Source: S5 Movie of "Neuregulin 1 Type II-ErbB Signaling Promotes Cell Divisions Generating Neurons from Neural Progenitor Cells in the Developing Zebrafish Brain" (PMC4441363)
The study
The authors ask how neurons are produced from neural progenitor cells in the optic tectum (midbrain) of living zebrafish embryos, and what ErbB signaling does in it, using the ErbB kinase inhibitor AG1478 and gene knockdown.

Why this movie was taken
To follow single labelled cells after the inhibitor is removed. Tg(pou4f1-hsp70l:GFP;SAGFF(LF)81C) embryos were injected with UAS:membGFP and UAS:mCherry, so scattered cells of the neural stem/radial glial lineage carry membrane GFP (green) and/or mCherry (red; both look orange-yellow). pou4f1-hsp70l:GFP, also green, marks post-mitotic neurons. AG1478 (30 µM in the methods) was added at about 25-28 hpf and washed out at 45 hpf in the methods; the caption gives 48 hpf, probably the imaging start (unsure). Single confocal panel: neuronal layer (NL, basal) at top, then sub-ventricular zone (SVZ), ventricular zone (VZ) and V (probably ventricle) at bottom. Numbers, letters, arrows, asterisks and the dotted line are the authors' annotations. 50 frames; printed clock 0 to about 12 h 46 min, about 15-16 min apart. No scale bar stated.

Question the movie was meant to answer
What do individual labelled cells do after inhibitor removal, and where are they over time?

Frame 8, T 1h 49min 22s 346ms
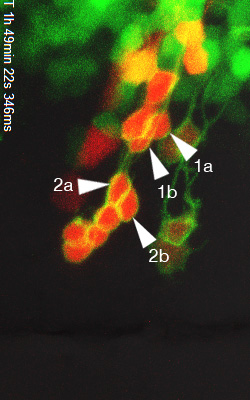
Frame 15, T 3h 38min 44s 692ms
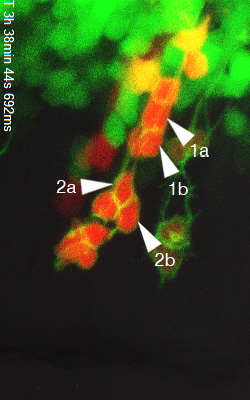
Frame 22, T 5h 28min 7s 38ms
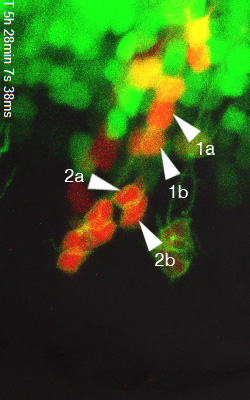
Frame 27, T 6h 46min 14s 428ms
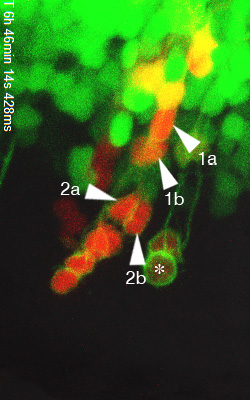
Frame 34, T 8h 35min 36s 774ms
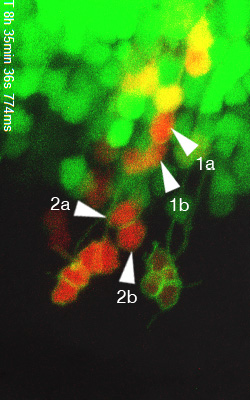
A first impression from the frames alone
Division products enter the neuronal layer because the differentiation front passes over them, not by net basal migration. Seen: after dividing in the SVZ, the four daughters stay put or shift toward the ventricle. The apical edge of GFP-positive somata advances several cell diameters, so 1a and 1b end inside the authors' neuronal layer and 2a/2b on its border. Established: newborn neurons are usually described as moving basally out of the proliferative zone. Inference: at this stage the tectal layers may form by a travelling differentiation boundary plus tissue thickening, with position assigned in place. The background does not explain this. Drug-free behaviour is not shown here.

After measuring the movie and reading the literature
Neuron layer grows down over nearly stationary daughter cells
In two zebrafish embryos filmed after an ErbB blocker was washed out, the layer of marked midbrain neurons extended toward the ventricle and reached newly divided cells that made little or no outward movement relative to basal landmarks, whereas in one younger untreated embryo all four newly divided cells climbed outward.

How does a newly divided cell come to lie in the neuronal layer: does it climb outward, or does the layer grow inward to meet it? The proper test, 3D tracks against both brain surfaces in stage-matched treated and control embryos, cannot be run on these movies, and the one untreated clone goes against the reader's general claim.

In S5 the description holds. Measured against an older labelled cell in the layer, three of four daughters end 13-28 px nearer the ventricle and one (1a) ends 14 px basal; a cell body is about 24-28 px. Against the same cell the front of GFP-positive somata advances 106 px on the left and 111 px on the right at threshold 80. A relative threshold gives only 22 px on the left, and saturation grows to 54%, so the size of the advance is uncertain. Its direction is not: background and membrane GFP fall while discrete new GFP-positive cells appear ahead of the old edge. An older sibling turns GFP-positive in place (G 58 to 254).

Two limits matter. The ventricular line itself recedes, so by frame 22 both pairs are about two cell diameters further from it: in that frame they moved basally. And none of the four daughters is clearly GFP-positive, so their neuronal identity is inferred.

S4, also washout, behaves alike: all four daughters end more apical in the image, though 2b hardly moves by frame 29, while a basal arbor stays roughly put and the layer grows down beside them. In S3 one red patch turns GFP-bright 60-80 px below a pigment cell without net approach to it, but this was followed by hand.

In untreated S1, four of four daughters move basally by 42-71 px, about three to six nuclear diameters, within five hours (Fig 1I). So 'not by net basal migration' is refuted as a rule for this tectum. Stage, drug, reporter and landmark all differ, so the contrast has no assignable cause.

The paper already says that neurons accumulate apically onto older ones and that daughters are 'incorporated'; I found no separation of migration from front advance. The nearest known statement is that tectal newborn neurons 'do not migrate but are rather pushed away' by a conveyor belt (PMC6477100), at later stages and along another axis.

Seen: positions, front and receding ventricle in two washout embryos. Inferred: apical addition with thickening. Untested: mechanism and any ErbB effect. Verdict: a real observation and a modest new case of a known principle.

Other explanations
1) Active basal migration balanced by apical stretching. For: S5 ventricle-to-pair distance grows 47-52 px by frame 22; 1a is 14 px basal against B; S1 daughters climb. Against: neuron N and sibling c0 keep station with 1a; S4 ventricular distance grows only about 14 px. About 20-25%; this cannot be excluded without a pial landmark.

2) Front is exposure, saturation, haze or reporter accumulation. For: saturation 0.4→54%, and the relative threshold shows only 22 px on the left. Against: falling background and membrane GFP, discrete new somata, layer growth in fixed tissue (Fig 1A, D). About 10% as the whole explanation; it certainly inflates the apparent advance.

3) Drift, rotation or focal change. For: B drifts down 10 px. Against: subtracting B keeps the result, and B-to-ventricle widens 268→319 px by frame 22. About 10%; rotation and out-of-plane motion are untested.

4) Stage, not drug, explains the S1 contrast. In S1 (30-45 hpf) daughters rise while the neurod:GFP layer is only forming; its automatic front is unreliable before frame 18 and then flat at y 75-78. S4/S5 start at 48-50 hpf. Stage, drug, reporter and landmark all differ, so this cannot be decided.

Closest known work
Nearest: PMC6477100 (review, opened, passages). In the tectum 'newborn periventricular neurons do not migrate but are rather pushed away from the TPZ in a conveyor belt manner'. Same: position set by tissue addition, not migration. Differs: later stages and tangential growth from the margin. Left as new: only a measured radial example in two washout embryos at about 48-62 hpf, and an untested contrast with one untreated clone.

PMC4441363 (source, opened): apical accumulation onto older neurons and incorporation of daughters; no displacement measured.

PMC9635872 (opened, passages): hindbrain, 'later differentiated neurons piled up on the top of the previously differentiated ones'; photoconversion at fixed times, no tracked daughters against a front.

PMC5356445 (opened, passages): zebrafish non-apical progenitors; states the standard view of migration to the mantle zone; nothing on daughter depth versus front in passages read.

PMC13724276 (opened, passages): tectal birth-order topography; not a displacement test. PMC5483323 could not be opened.

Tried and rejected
S5 ventricular line after about frame 25: trough fades to noise, only frames 5-22 used. Relative front threshold: saturating reference, reported as contrary (105→127). Fixed spots 'nL' and early n2: contaminated by annotations or labelled cells. S1 left-edge neurite tracking failed (jumps to neurons late); cross-correlation used, weak (0.2-0.4) in late frames, shifts ≤10 px. Automatic S1 nuclear centroids agree with hand tracks but are seeded by them, so not independent. S1 front detection: membrane GFP of labelled cells contaminates it, unusable before about frame 18. S1 ventricular trough noisy (149-179). S4 ventricle after frame 29 and arbor after frame 31 not usable. S3 patch followed by hand with bleed-through possible; S3 frame 1 is a corrupt decode. S2 not measured.

